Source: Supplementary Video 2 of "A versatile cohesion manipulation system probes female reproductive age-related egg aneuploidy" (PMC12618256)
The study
The authors engineered knockin mice in which the meiosis-specific cohesin subunit REC8 carries a C-terminal FKBP12 F36V-mClover3 tag, so that endogenous REC8 can be watched in live oocytes and degraded on demand, as a way to model age-related loss of chromosome cohesion in young eggs.

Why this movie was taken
It is part of the basic characterisation of the tagged mice, with no degrader described for this movie. It shows one live REC8-FKBP12 F36V-mClover3 oocyte going through meiosis I chromosome segregation. Green is endogenous REC8 (mClover3); grey is chromosomes, labelled with the DNA dye SiR-5-Hoechst. Single merged panel, confocal; the paper does not say whether the frames are single sections or projections (stacks were taken with 1.5 µm spacing). Frames are 3 min apart, and the printed clock runs from 0 to 48 min. Scale bar 5 µm.

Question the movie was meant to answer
Where is REC8 on the chromosomes, and how do its signal and the chromosomes behave over time during this division?

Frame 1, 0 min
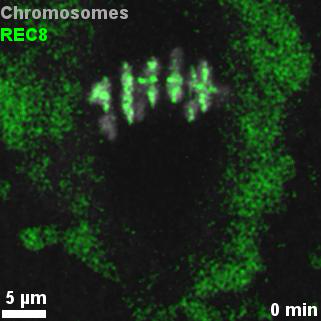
The cell is a mouse oocyte in meiosis I, where homologous chromosomes must separate while sister chromatids stay paired. REC8-containing cohesin holds sisters together, and its arm cohesion beyond each crossover also keeps the homologues linked as a bivalent while the spindle pulls their kinetochores toward opposite poles. From other work, anaphase begins when APC/C activation frees separase to cleave arm REC8, while SGO2-PP2A shields pericentromeric REC8 for meiosis II. Tagged endogenous REC8 lets the movie ask where cohesin sits, and when and where it is lost.

The oocyte now appears to be in metaphase I. Its bivalents lie side by side, stretched along the presumed spindle axis, and no homologues have separated. REC8 runs along the chromosome axes as beaded lines, so arm cohesin is still present. Several bivalents carry a REC8 crossbar near mid-length, the shape expected where arms distal to a chiasma turn sideways. Fewer than the mouse's 20 bivalents are visible, and the fainter, REC8-poor chromatin may be partly out of focus, so I would not read it as cohesin-free.

The dark zone around the chromosomes probably reflects the unlabelled spindle excluding organelles. The surrounding cytoplasmic signal could be soluble REC8, autofluorescence, or both.

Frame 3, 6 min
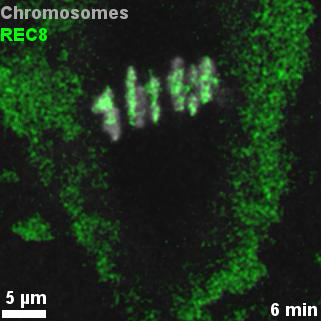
The oocyte stays in metaphase I: its bivalents remain under tension without letting go, and no pair of homologues has come apart. REC8 still runs in beads along the bivalents from end to end, so this interval gives no sign of wholesale arm cohesin cleavage by separase.

The bivalents are not static. One near the middle of the plate sits about 2 µm farther toward one pole at 3 min than at 6 min, if it is the same bivalent. Such shifts would fit kinetochore microtubules at the two poles continually growing and shrinking while chiasmata resist the pull.

The REC8 crossbars come and go: one bivalent's is missing by 3 min while those of its neighbours persist, and by 6 min most are indistinct. Because axial REC8 remains, I suspect bivalents rotating or leaving focus rather than local cohesin loss. REC8 has also appeared on part of the chromatin at the plate's edge that looked bare at 0 min, supporting the earlier caution about focus.

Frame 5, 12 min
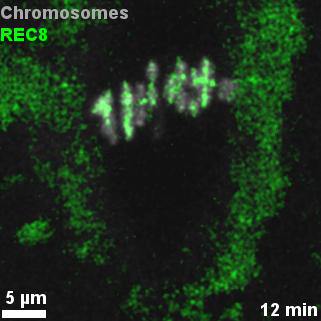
The oocyte is still in metaphase I. Arm cohesion is holding, so the spindle moves whole bivalents rather than splitting them. One elongated bivalent slid about 1.5-2 µm toward one pole between 6 and 9 min, then stayed there. Its neighbour, if it is the same bivalent, shifted about as far the opposite way, mostly after 9 min. REC8 stays continuous along the first bivalent as it moves, which suggests that both homologues travelled together. Opposite movements in neighbours argue against drift of the whole spindle and fit a separate tug-of-war at each bivalent's kinetochores.

A sharp REC8 crossbar is again visible on a bivalent near the plate's edge. Its return supports rotation or focus, not cohesin loss, as the reason crossbars faded earlier. Beside it, REC8-bearing chromatin outlines an open ring, perhaps a bivalent with two crossovers or simply overlapping neighbours. REC8-poor chromatin appearing at the edge is probably another bivalent entering focus. There is still no sign of separase acting on the arms.

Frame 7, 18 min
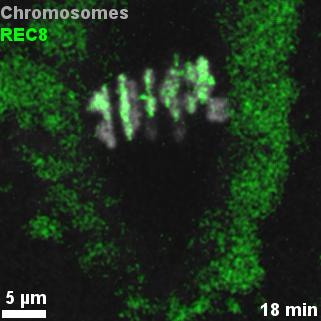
The oocyte is still in metaphase I. Kinetochore pulling moves and stretches its bivalents, while arm cohesion keeps the homologues linked. The long bivalent second from one end of the plate shifted nearly 2 µm toward one pole by 15 min, part of it shared with the whole plate. By 18 min its trailing end had moved all the way back but its leading end only partly, leaving it 15-20% longer, at roughly 7.5 µm. REC8 remains continuous along it, so this may be a moment of higher tension or a change in tilt, but it is not disjunction.

The ring seen at 12 min resolved by 15 min into separate elongated structures, one with its own REC8 crossbar. Overlapping neighbours now seem likelier than one bivalent with two crossovers. REC8 side projections persist or sharpen on other bivalents, so these chiasma-like sites have not dissolved.

REC8-poor chromatin persists at the plate's ends, and faint patches lie poleward of two bivalents. These patches could be out-of-focus chromosomes or centromeric ends, and do not show cohesin cleavage.

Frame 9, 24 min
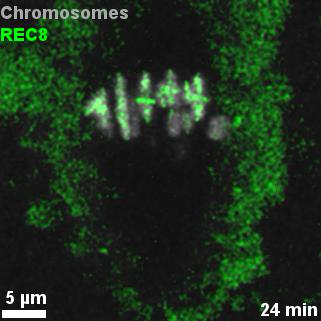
The oocyte is still in metaphase I, with arm cohesion intact. The clearest evidence is the third bivalent along the plate: its one-sided REC8 projection at 18 min has become a sharp bar about 2 µm long by 24 min, crossing a REC8-lined axis. This cross is expected from a single interstitial crossover in telocentric mouse chromosomes: centromeric arms stretch poleward, while distal arms, whose cohesion locks the chiasma, turn sideways. The bivalent probably rotated into view rather than gaining REC8.

The neighbouring long bivalent stretched from about 7.5 to 8.5 µm by 21 min and was back to its starting length by 24 min. Fluctuating kinetochore tension against elastic chromatin would explain this, although tilt could contribute. Its REC8 looks somewhat paler relative to DNA, but the signal remains continuous, so focus or bleaching is likelier than cleavage.

Chromosomes at the opposite end of the plate moved about 2 µm toward one pole together, leaving the plate less slanted. Unlike the earlier opposing shifts, this suggests slight spindle rotation or collective realignment.

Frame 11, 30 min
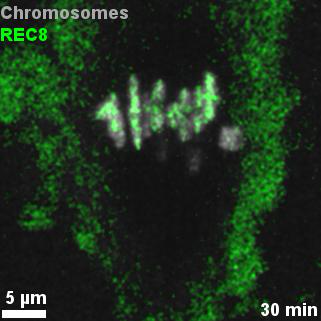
The oocyte is still in metaphase I, and arm cohesion is still resisting the spindle. The long second bivalent stretches again, from roughly 7.5 to 8.5 µm, without parting, and REC8 is continuous along it. Its REC8 looked pale at 24 min but is now bright, which favours focus over bleaching or cleavage as the cause.

The third bivalent's sharp crossbar becomes diffuse by 27 min and is gone by 30 min, while REC8 remains on its axis, although patchily. Separase releasing the distal arms should let these homologues part, and they have not, so rotation or focus is likelier. The compact, REC8-poor chromosome at the plate's edge carries thin REC8 streaks at 27 min only, again pointing to focus.

Most chromosomes shifted together by 1.5-2 µm, so the spindle, or perhaps the whole oocyte, probably moved. The faint poleward patches kept pace with the plate, so they are probably out-of-focus chromosomes, not chromosomes segregating early.

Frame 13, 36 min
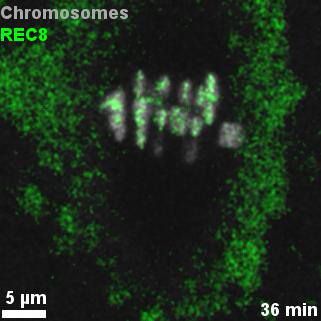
The oocyte may be entering the first steps of anaphase I: its bivalents are losing REC8 signal, but their homologues have not yet separated. Relative to DNA, REC8 was as strong at 33 min as in the preceding minutes. By 36 min it is down by roughly a quarter to a third across the plate, below any earlier level, and every bivalent that can be followed is dimmer. Early arm cleavage by separase would do this. Cytoplasmic signal is also about a tenth lower, so imaging explains part of the drop, and one frame does not settle it. Axial REC8 and side projections remain, so arm cohesin has not been lost wholesale.

Near mid-plate, the third bivalent was continuous at 33 min. By 36 min it appears as two REC8-bearing pieces about 1.5 µm apart, with faint DNA and REC8 bridging toward its long neighbour. The next chromosome group shows a similar, shallower gap. If these arms had been released, spindle pulling should carry the outer ends apart, yet the end-to-end spans have barely changed. Tilting out of focus, or chromosomes shifting past one another, remains at least as likely.

The long second bivalent stays joined at nearly 9 µm. The faint poleward patches lie no farther from the plate, which argues against early segregation.

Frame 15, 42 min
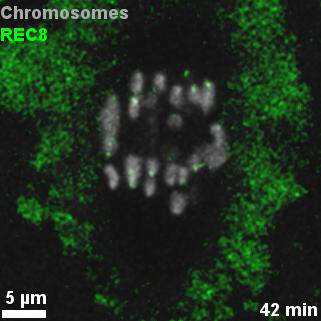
The oocyte has entered anaphase I: arm cohesion has given way and homologues have moved apart. REC8 was lost before they moved. At 39 min the bivalents still formed one plate, yet REC8 relative to DNA was only about half its 24-33 min level, with every bivalent that can be followed dimmer. By 42 min only about an eighth remains, and two chromosome groups lie roughly 9 µm apart. DNA stays sharp and the cytoplasmic signal changes little, so bleaching or focus cannot easily explain this loss. Separase cleaving arm REC8 is the likely cause, already under way at 39 min. A separase sensor in other mouse oocytes likewise stays uncut until just before segregation (PMC12017502). Bivalents probably held until too little cohesin was left to resist the spindle.

Small REC8 foci remain, several at or near the poleward ends of chromosomes. In telocentric mouse chromosomes this fits pericentromeric cohesin, probably protected by SGO2-PP2A so that sisters stay paired until meiosis II.

Elongated chromatin at both edges and a small mid-zone mass may be late-separating homologues or overlapping chromosomes. The edge chromatin has also lost nearly all its axial REC8, so any delay there is probably not from retained arm cohesin. The intact plate at 39 min suggests that the gaps at 36 min were not completed disjunction.

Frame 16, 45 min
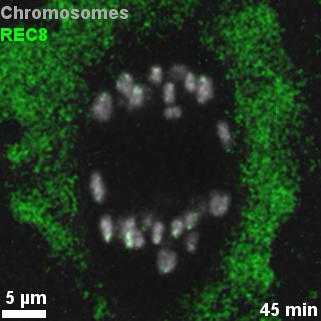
The oocyte is in mid-to-late anaphase I, with the spindle now carrying the separated homologues poleward. The two main chromosome groups move from roughly 9 µm to about 16 µm apart in 3 min, a combined rate of about 2.4 µm/min. Kinetochore-fibre shortening, spindle elongation or both could drive this; without labelled poles, the movie cannot apportion them. Most of the displacement in the frame belongs to one group, while the surrounding cytoplasm moves much less, so the spindle probably also shifted as a whole. In other mouse oocytes the spindle migrates again after anaphase onset (PMC6168559).

The elongated chromatin at both plate edges has given way to chromosomes on opposite sides of a cleared mid-zone, supporting late-separating homologues there. These outer chromosomes still trail, bowing each group. The small mid-zone mass now sits just behind one group as a two-lobed body, perhaps sister arms splaying apart.

REC8 foci now mark the poleward tips of many chromosomes in both groups, while most arms look REC8-poor. This strengthens the case for protected pericentromeric cohesin holding sisters together. Chromosomes without a visible focus may simply have their centromeres out of focus.

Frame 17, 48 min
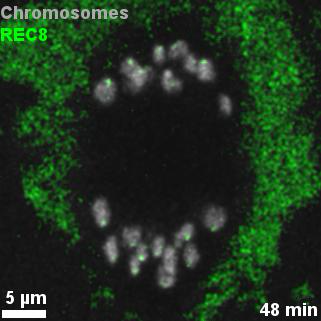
The oocyte continues anaphase I, still driving its homologues poleward but more slowly. The two groups' centres are now about 19-20 µm apart, a gain of roughly 4-4.5 µm in 3 min, or about 1.5 µm/min. Both groups move about 2 µm in opposite directions across the frame. The cytoplasm beside the spindle, however, also slides about 2 µm along the spindle axis. Relative to it, one group barely moves and the other covers about 4 µm, in the same sense as before. The spindle may therefore still be shifting through the oocyte, or the cytoplasm may be flowing past it.

Some laggards are catching up. A trailing outer chromosome in each group moves about 3 µm, and the two-lobed body now sits against its neighbour. No chromatin remains in the visible mid-zone, so no bridge or laggard appears in this plane. Each group stays broad, as expected from the wide-poled, acentrosomal spindles of mouse oocytes.

REC8 persists as small foci on many poleward tips while arms look bare, so the pericentromeric pool survives this far into anaphase. Probably it still joins sisters for meiosis II, but the movie ends before polar body extrusion or any test of that.

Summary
In this mouse oocyte, REC8 cohesin holds sister chromatids together. Its arm cohesion also locks crossovers, so homologues stay linked while the spindle pulls them in opposite directions. From 0 to 33 min the oocyte is in metaphase I. REC8 lines the bivalents, which shift by 1.5-2 µm, sometimes opposite to their neighbours, and one stretches to nearly 9 µm without parting. REC8 then fades while the plate still holds: relative to DNA it is roughly a quarter below its 24-33 min level at 36 min and half of it at 39 min.

By 42 min only about an eighth remains and two chromosome groups lie about 9 µm apart, with some chromatin at the edges still trailing or elongated. Separase cleavage, known from other work, is the likely trigger. The groups are about 16 µm apart at 45 min and 19-20 µm at 48 min, a slowing separation that leaves the visible mid-zone clear. Small REC8 foci persist, many at poleward tips, consistent with protected pericentromeric cohesin. The movie ends before polar body extrusion.

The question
The movie answers this clearly for the main pattern and partly for the details. In metaphase I, REC8 lies in beads along bivalent axes, with crossbars at chiasma-like sites (0, 12 and 24 min). The signal falls over 6-9 min, between 33 and 42 min, and at least half is gone before homologues separate. Foci remain on many chromosomes through 45 and 48 min, often at the poleward tips. Sharp DNA and a nearly steady cytoplasmic signal argue against bleaching or focus as the main cause of the loss. REC8 per DNA also drifts down from 0 to 24 min, but REC8-poor chromatin enters the visible plane then, so that slow decline is not evidence of cleavage.

Without a centromere marker, pericentromeric identity is inferred. Separase activity and its local inhibition are not reported by any label, the 36 min drop is partly shared by the cytoplasm, and not all 20 bivalents can be followed.

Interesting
REC8 is down by half at 39 min while the plate still holds. Bivalents may tolerate partial cohesin loss until a threshold is crossed. I am fairly sure of the order, since all the bivalents that can be followed dim and DNA stays sharp, but the threshold is a guess. Imaging every 10-20 s with a separase sensor, plus graded REC8 degradation, could test this.

Chromosomes at the plate's edges appear to separate late: chromatin there is elongated or trailing at 42 min, although its axial REC8 is nearly gone, and outer chromosomes still trail at 48 min. Longer arms, tangled chromatids or weaker forces at the spindle's rim could explain this. I am moderately sure they trail, but not why. Three-dimensional tracking with chromosome-specific and spindle labels would help.

Residual foci differ in brightness, and some chromosomes show none at 48 min. Pericentromeric cohesin may vary between chromosomes, perhaps affecting which lose sister cohesion with age. Confidence is low, because focus could explain it. Full-volume quantification with centromere and SGO2 markers, compared in young and old oocytes, could test this.

